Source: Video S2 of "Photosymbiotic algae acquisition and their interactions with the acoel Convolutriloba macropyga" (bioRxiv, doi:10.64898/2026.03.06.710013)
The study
Adults of this small marine worm carry green algae in their bodies, while juveniles from eggs were already known to hatch without them. The authors keep hatchlings in algae-free filtered seawater for up to five days, add cultured Tetraselmis (strain SAG 35.93, isolated from a related worm, C. longifissura), and study the animals by light, confocal and electron microscopy.

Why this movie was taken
It is part of the description of living juveniles in medium containing algae. Living juveniles were filmed through a Leica DM750 microscope with a colour camera; no stain or fluorescent marker is described for these films, so colours should be natural. Single panel, 156 frames. The file has no caption: the exact age, exposure time, frame interval, magnification and scale are not given. The many small yellow-green bodies are presumably the added algae and the much larger bodies the juveniles; the red colour in one large body is not explained.

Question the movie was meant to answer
How do juveniles behave when algae are in the medium, and what, if anything, happens to the algae around them?

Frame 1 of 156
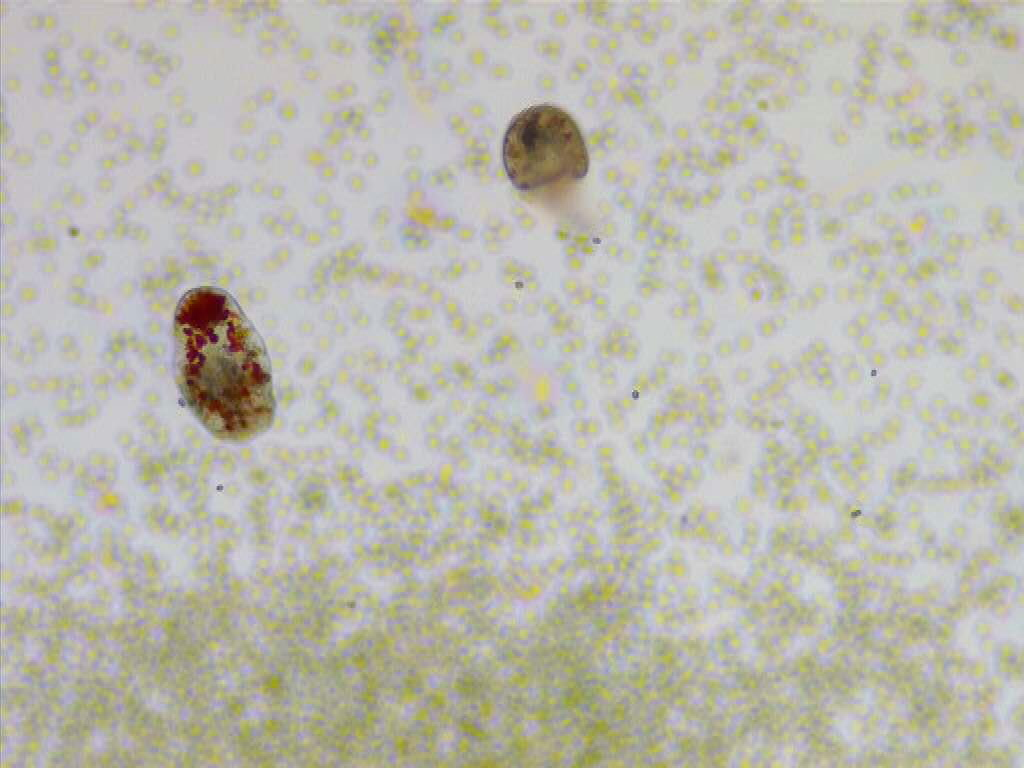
Juvenile acoels have been placed among the free-living algae they must acquire from outside, because they hatch without them. An acoel glides and swims on a ciliated epidermis, bends with its body-wall muscles, and in acoels generally the mouth opens into a central digestive tissue that engulfs food. In *C. macropyga* the mouth lies in the middle of the ventral side and is the only opening (PMC13650328), so an alga has to get under the body to be eaten. Any future symbiont probably enters as a swallowed cell that escapes digestion. Tetraselmis is a walled green flagellate that can swim with four flagella or settle and stop moving. The film asks whether juveniles seek, gather, eat or merely disturb these cells.

At the start, algae vastly outnumber the two presumed juveniles, forming a dense lawn on one side and thinning into loose clusters around the worms. Most algae are blurred while the worms are largely sharp, so many lie at another depth, and apparent closeness need not mean contact. One worm is extended into an oval, with pigmented inclusions packed at one end and scattered through the body. Adults carry red pigment cells in the posterior region and red-orange rhabdoid glands throughout (PMC13650328), so the packed end is probably the tail. The other worm is compact and domed, with a blurred extension that is probably a part of its body bent out of focus, though secreted material is possible. Neither ingestion nor internal algae can be established yet, and motion cannot be judged from one frame.

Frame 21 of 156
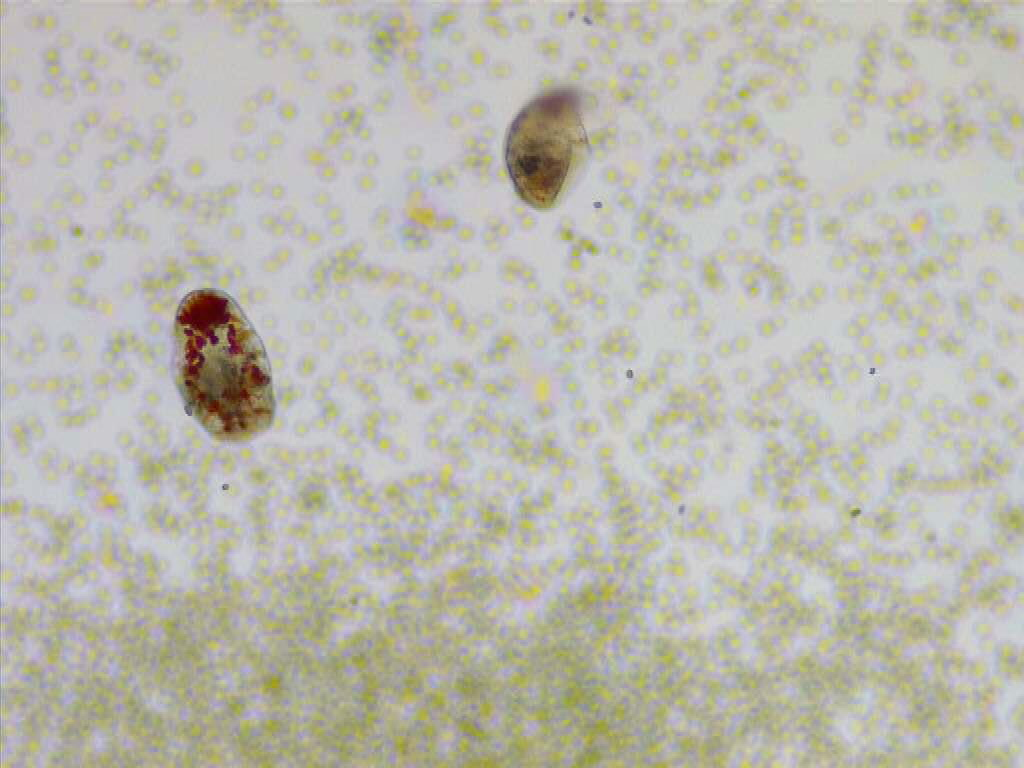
The more active juvenile unfolds and turns almost in place, probably as body-wall muscles release a strong bend while epidermal cilia rotate it. It stays domed at first, then lengthens and swings round in the second half of the interval, and its dark internal mass ends up near the opposite end of the visible body. The blurred extension sweeps round with the turning body, which strengthens the reading of an out-of-focus body part over secreted material.

Nearby suspended particles move toward this worm, faster once it turns, and one reaches its vicinity. Ciliary beating combined with turning could draw water inward like this, although cilia are not resolved and independent swimming cannot be excluded for each particle. A small algal clump also rearranges, whereas the blurred lawn stays fixed, probably settled beyond the flow's reach. The heavily pigmented juvenile keeps its shape and position, although a particle shifts along its flank. No particle is seen entering either worm.

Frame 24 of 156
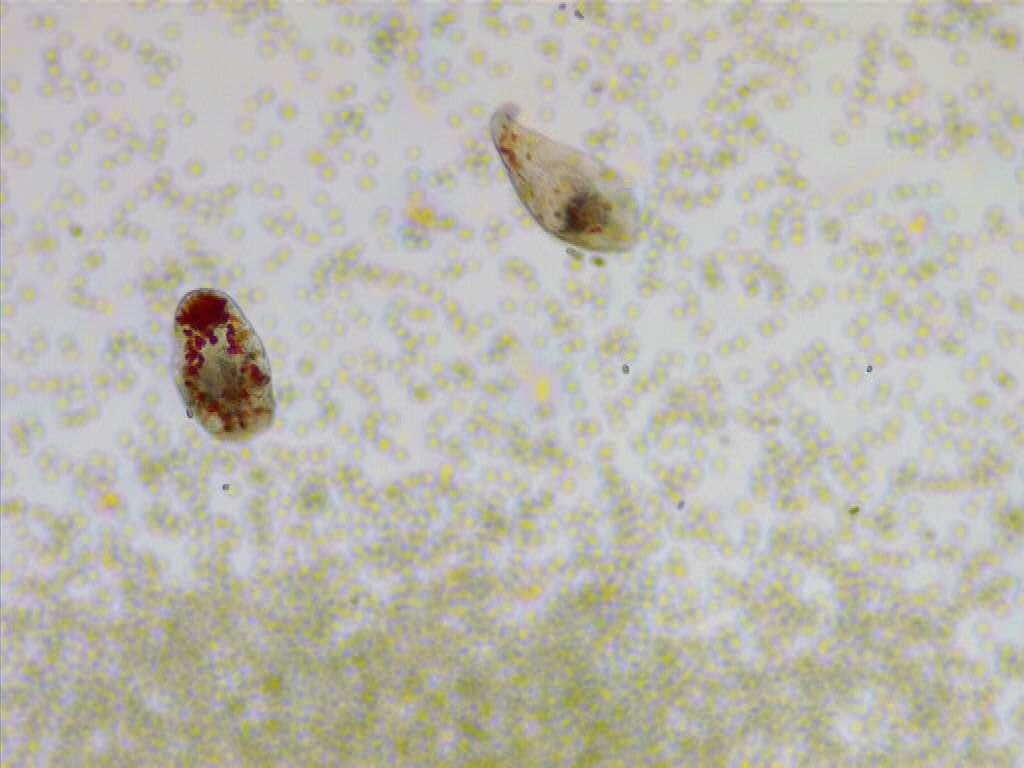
The active juvenile opens out of its fold into a long teardrop, probably as the body-wall muscles holding the bend relax and opposing fibres extend it, while cilia continue the swing. The change is progressive: the narrow end sweeps round and comes into focus, showing small pigmented inclusions, and a translucent margin spreads beyond the dark internal mass at the broad end. The blurred extension is therefore body tissue, and the secretion alternative can be dropped.

The broad end advances over the nearby suspended particle, which reaches its margin and is then lost against the body. It could lie above or beneath the worm, so this is not evidence of swallowing. The small algal clump is disturbed as the worm meets it, leaving two distinct bodies beside its flank. Particles farther out on that side drift slightly toward the worm, but those beyond the narrow end drift away, suggesting that water passes along the animal rather than only converging on it. The pigmented juvenile remains still.

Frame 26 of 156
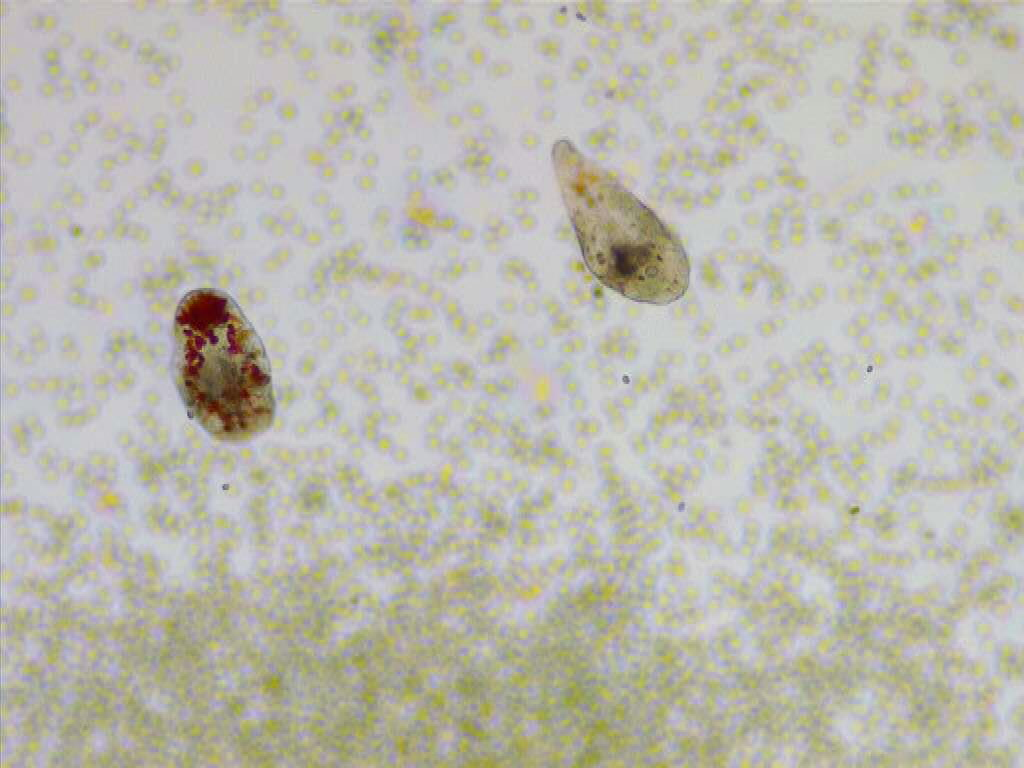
The active juvenile stops turning in place and swims forward with its broad end leading, so that end is probably its head. Its body straightens and flattens: the hook at the narrow end opens out and the outline sharpens, as expected when bending muscles relax and cilia provide the thrust. The dark mass and the pigmented inclusions shift from the flank toward the midline, suggesting a slight roll. A clear round structure now resolves near the leading end. It could be the statocyst, the gravity sensor that acoels carry at the front, but a vacuole or other inclusion would look similar.

The two bodies beside the flank, presumably algae, are carried along and re-aligned, and they still touch the margin at the end. Entrained water or weak sticking could move them; capture is not shown. One suspended particle is displaced ahead of the worm and another follows behind, which fits water moved by a swimming body better than feeding-like inflow. The blurred algal lawn and the pigmented juvenile stay put.

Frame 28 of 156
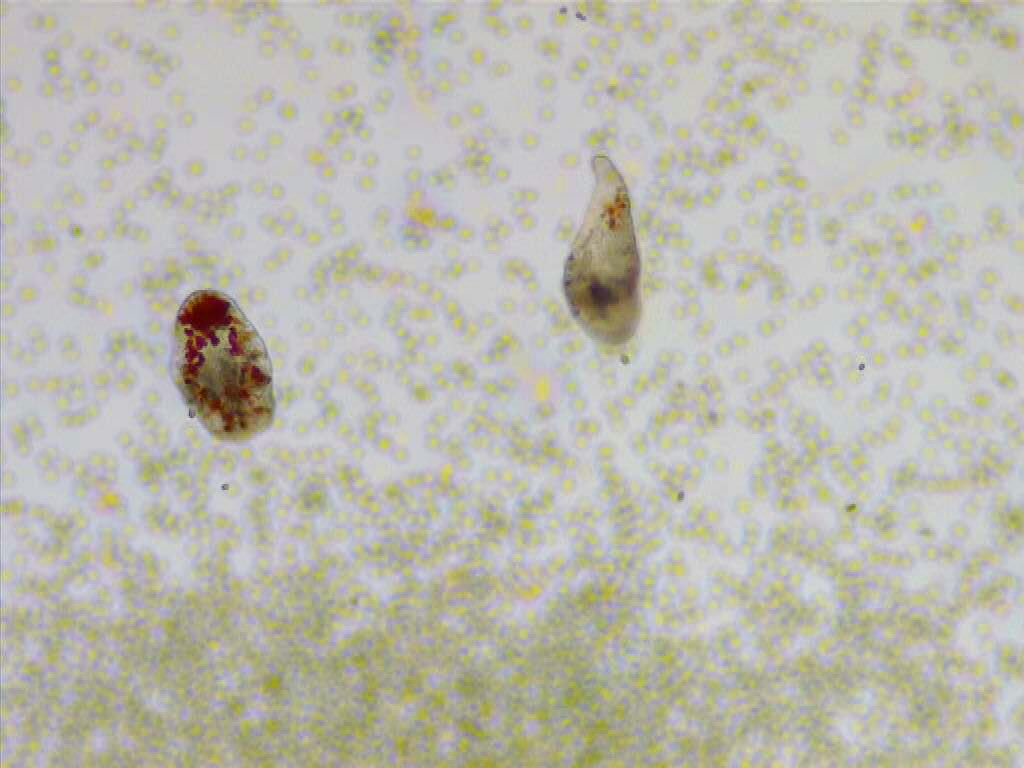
The active juvenile steers to a new heading as it swims, probably by shortening body-wall muscles along one flank while cilia keep driving it forward. Its broad end swings through a wide arc and the narrow end swings the opposite way, in the opposite sense to the swing with which it unfolded. The body also becomes narrower, and the pigmented inclusions cross to the other flank, so a flattened animal is probably rolling partly onto its side. The leading end tilts out of focus, and the clear round structure can no longer be followed.

Water ahead seems to be drawn toward the worm: the particle in front moves in and meets the leading margin, and more distant particles also shift toward the worm, faster in the second half. Backward-beating cilia could cause this, but the particle stays visible outside, so no swallowing is shown. The turning body covers the two presumed algae that were riding at its flank, and their fate is unknown. The pigmented juvenile and algal lawn remain still.

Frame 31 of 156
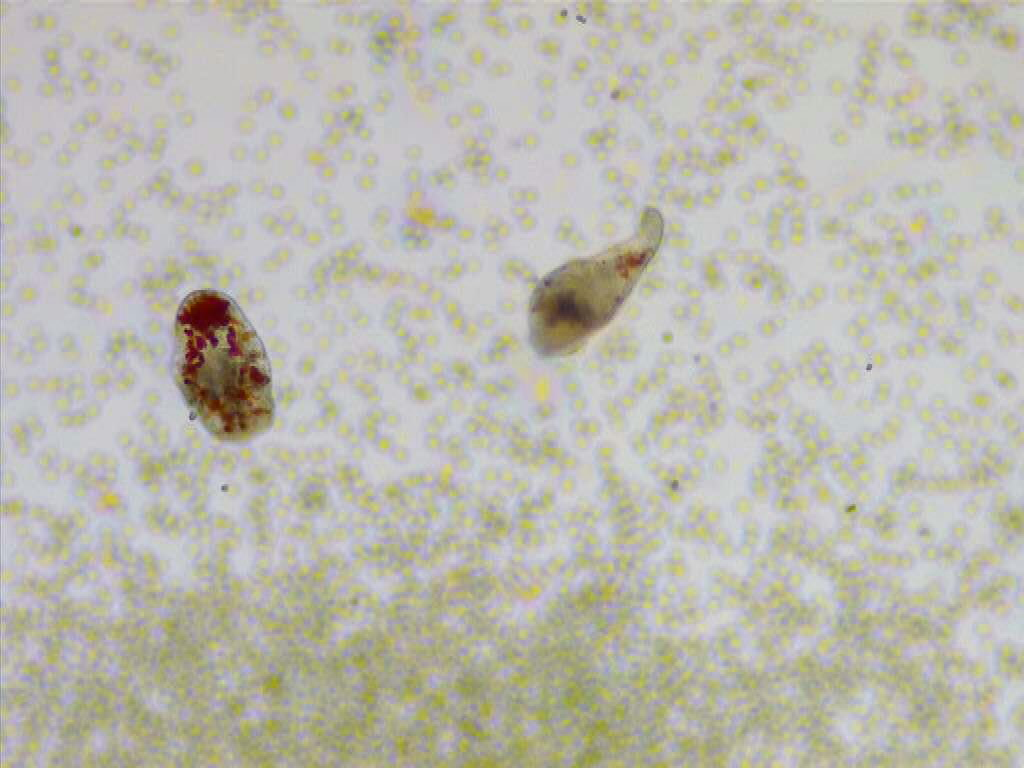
The active juvenile keeps turning in a tight arc, with its broad leading end swinging away from the suspended particle it had met while the narrow end swings the opposite way. Cilia probably provide the thrust and unequal flank-muscle contraction the steering. The narrow tip lags behind this rotation, so the bend near it deepens, while the pigmented inclusions stay on the same flank and give no sign of a further roll.

The greenish particle, plausibly an alga, is not eaten at this meeting: it slides from the leading margin to the flank, then separates into open water as the worm turns away. Several particles on that side first shift toward the worm, then stall or drift outward late in the turn. This shared reversal favours water stirred by the animal over independent swimming or a steady feeding current. The two covered bodies cannot be traced, and the pigmented juvenile and settled algal lawn remain still.

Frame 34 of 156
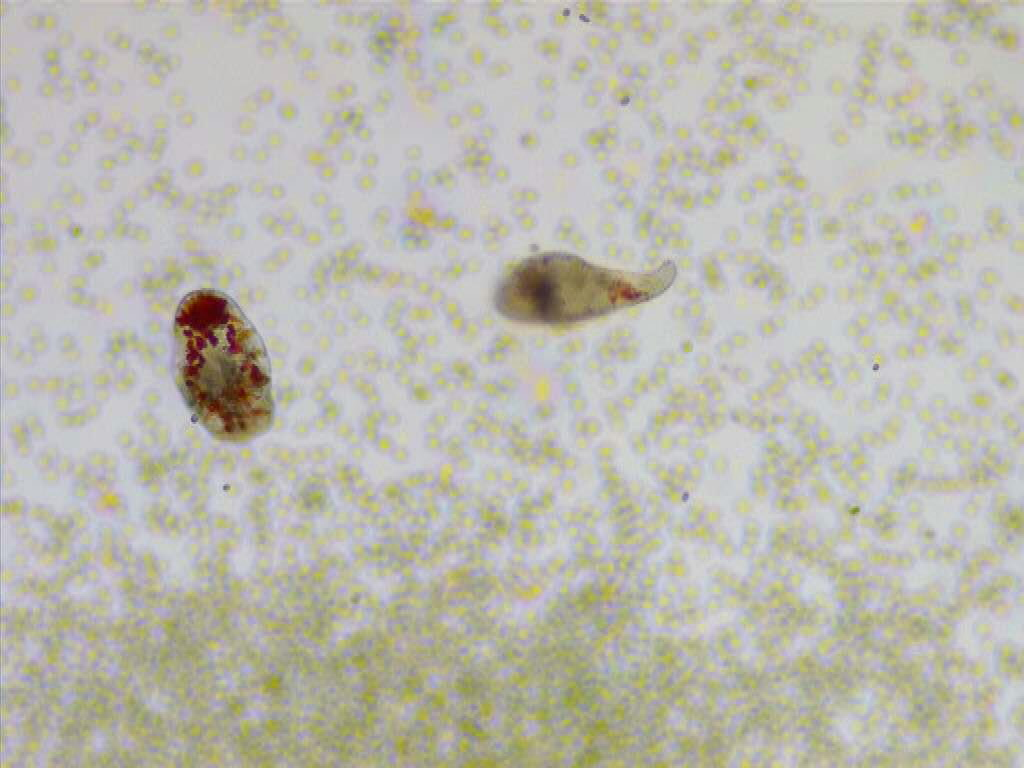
The active juvenile continues its tight turn while moving forward a short way, with its head swinging round to face roughly toward the pigmented juvenile. Most of the rotation comes early and then slows, suggesting that the flank muscles ease their unequal pull while cilia still drive the body. The tip stays hooked, so it probably remains under local muscle tension. The head blurs as it tilts out of focus, and the dark mass narrows into a band across the body, through tilt or internal shifting.

A suspended particle at the advancing flank is pushed sideways with the turn, slows as the worm slows, and ends up separate in the water. It could be one of the two covered bodies, but its identity is uncertain. The greenish particle and its neighbours drift farther away on the side toward which the tail sweeps, as expected from tail-displaced water and ciliary backwash. No capture is seen, and the pigmented juvenile and lawn stay still.

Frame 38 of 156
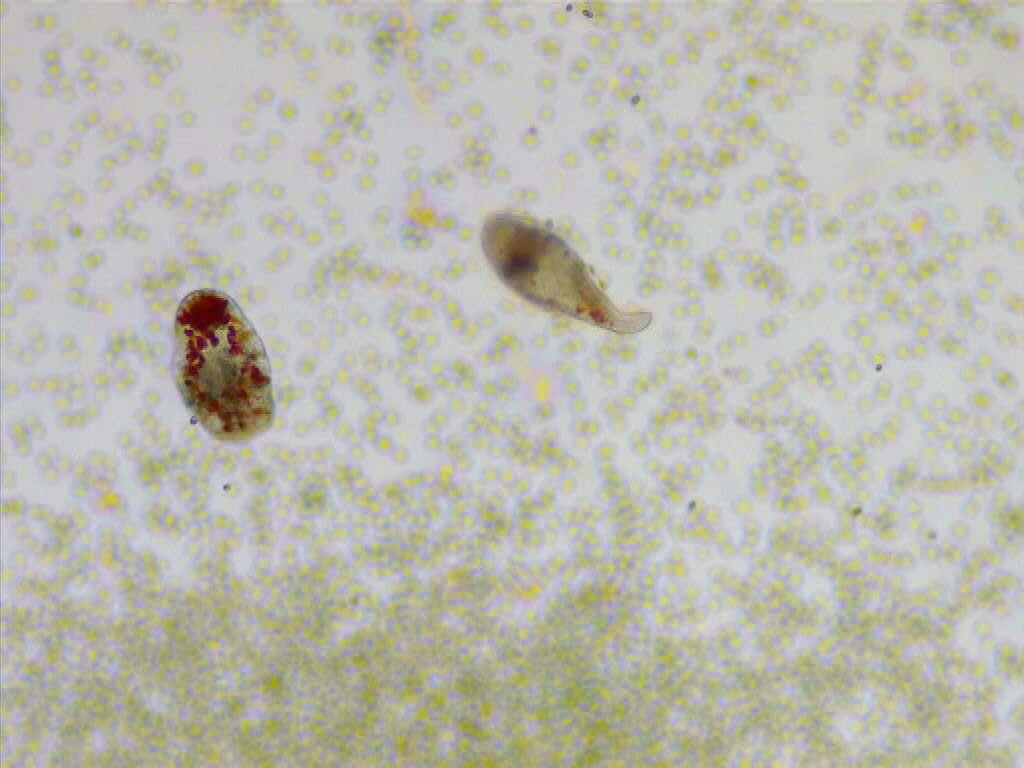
The active juvenile keeps turning the same way without stopping, so its head swings past the pigmented juvenile and now points to one side of it. The tail shifts first while the trunk holds its heading, then the whole body rotates faster and advances slightly. Renewed unequal shortening of the flank muscles, with cilia supplying thrust, would explain this. The body narrows and lengthens a little and the head sharpens, so it is probably levelling out. The tip stays hooked.

The particle beside the advancing flank is carried along with the swing and remains outside, so displacement still explains its motion better than capture. On the opposite side of this same margin, toward the tail, small greenish bodies appear and hold nearly still as the flank withdraws. They are probably algae uncovered by the worm, possibly including the two lost earlier, rather than algae stuck to its skin. More distant particles shift mainly sideways or outward, as stirred water would carry them. The pigmented juvenile and lawn stay still.

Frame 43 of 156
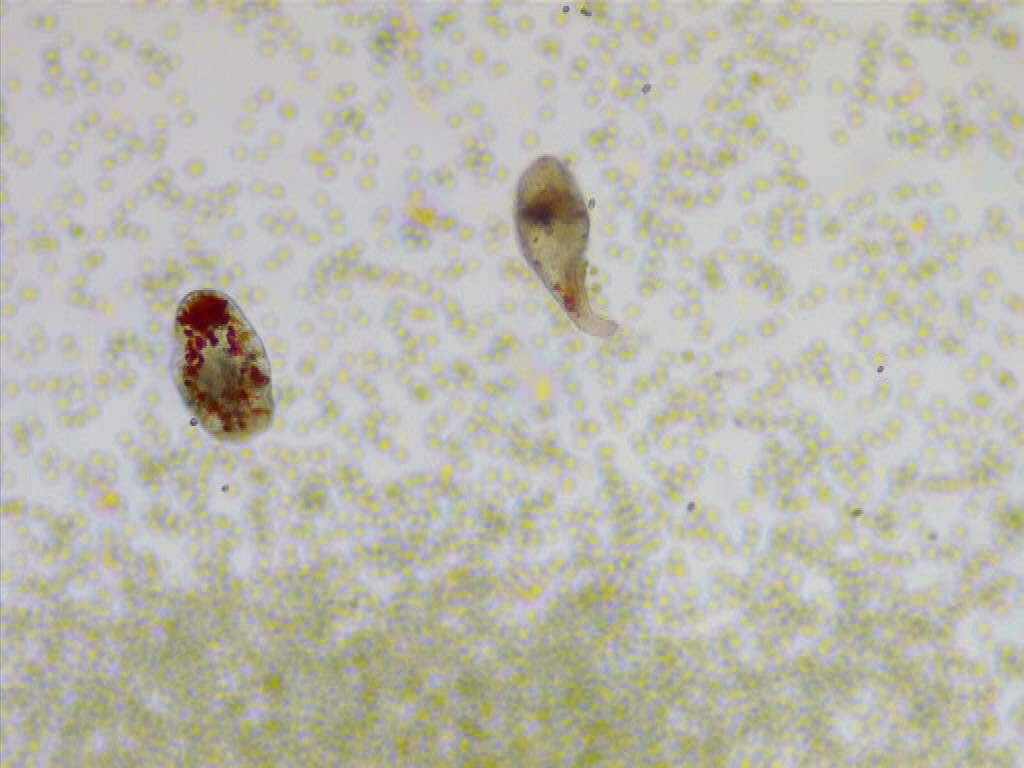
The active juvenile keeps steering the same way while swimming forward, so its head now points well clear of the pigmented juvenile. The rotation is uneven, nearly pausing before a last quick advance. The inner flank of the turn becomes concave ahead of the tail, which fits stronger muscle shortening there while cilia push. The dark mass becomes a sharper band across the body, so the trunk has probably rolled or changed tilt.

The suspended particle on that flank is carried with it and ends just clear of the margin, so it was pushed, not captured. The greenish bodies near the tail barely move as the worm slides past, strengthening the view that they are uncovered algae, not attached cells. A faint particle ahead is lost as the head approaches; overlap or defocus is as plausible as uptake. The pigmented juvenile and settled lawn stay still.

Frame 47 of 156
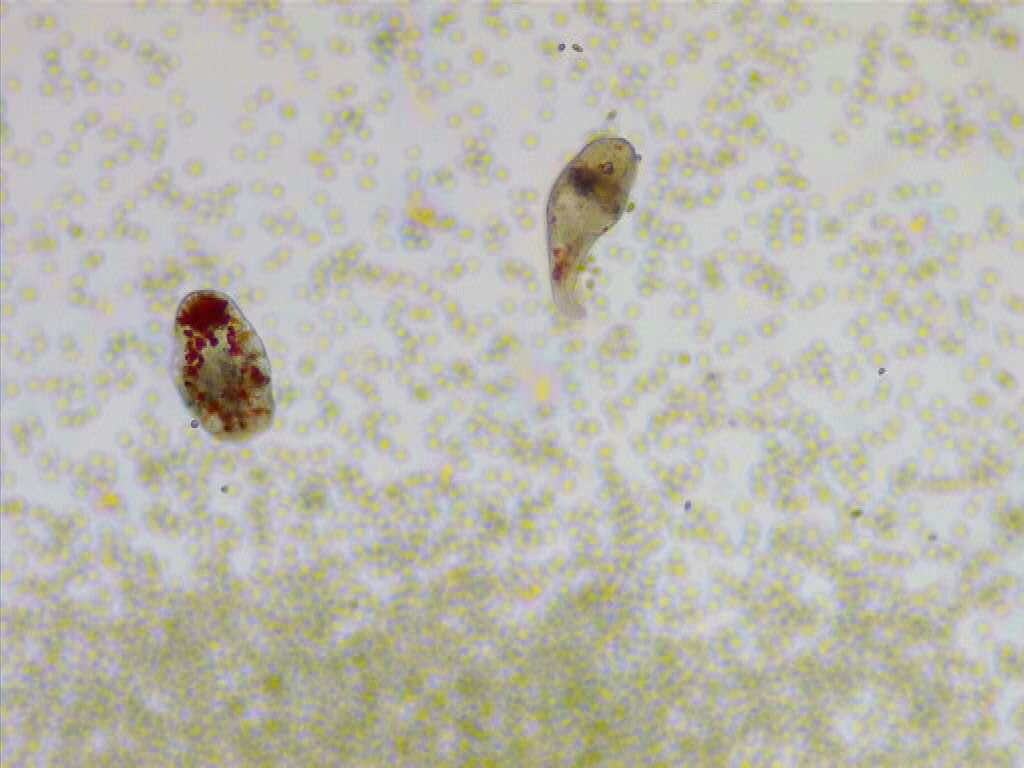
The active juvenile continues the same turn, gathering speed as it goes. Its head swings farther from the pigmented juvenile while the tail tip swings the opposite way. The inner flank stays concave, so muscle shortening there probably still steers as cilia drive the worm slowly forward. The head comes into sharper focus, probably by levelling out, and shows a dark-rimmed rounded structure ahead of the dark mass. It could be the statocyst seen again, but its brownish tint also fits an inclusion or ingested particle; no uptake was seen.

Water ahead is evidently drawn in: a single particle and a separate pair both move toward the head, the single one fastest at the end, as backward-beating cilia would produce. The flank particle travels with the body and now looks greener at its margin, so it is plausibly an alga. A smaller body keeps its place on the head's edge, suggesting brief adhesion or a trapping current. Both remain outside. The algae by the tail, the settled lawn and the pigmented juvenile barely move.

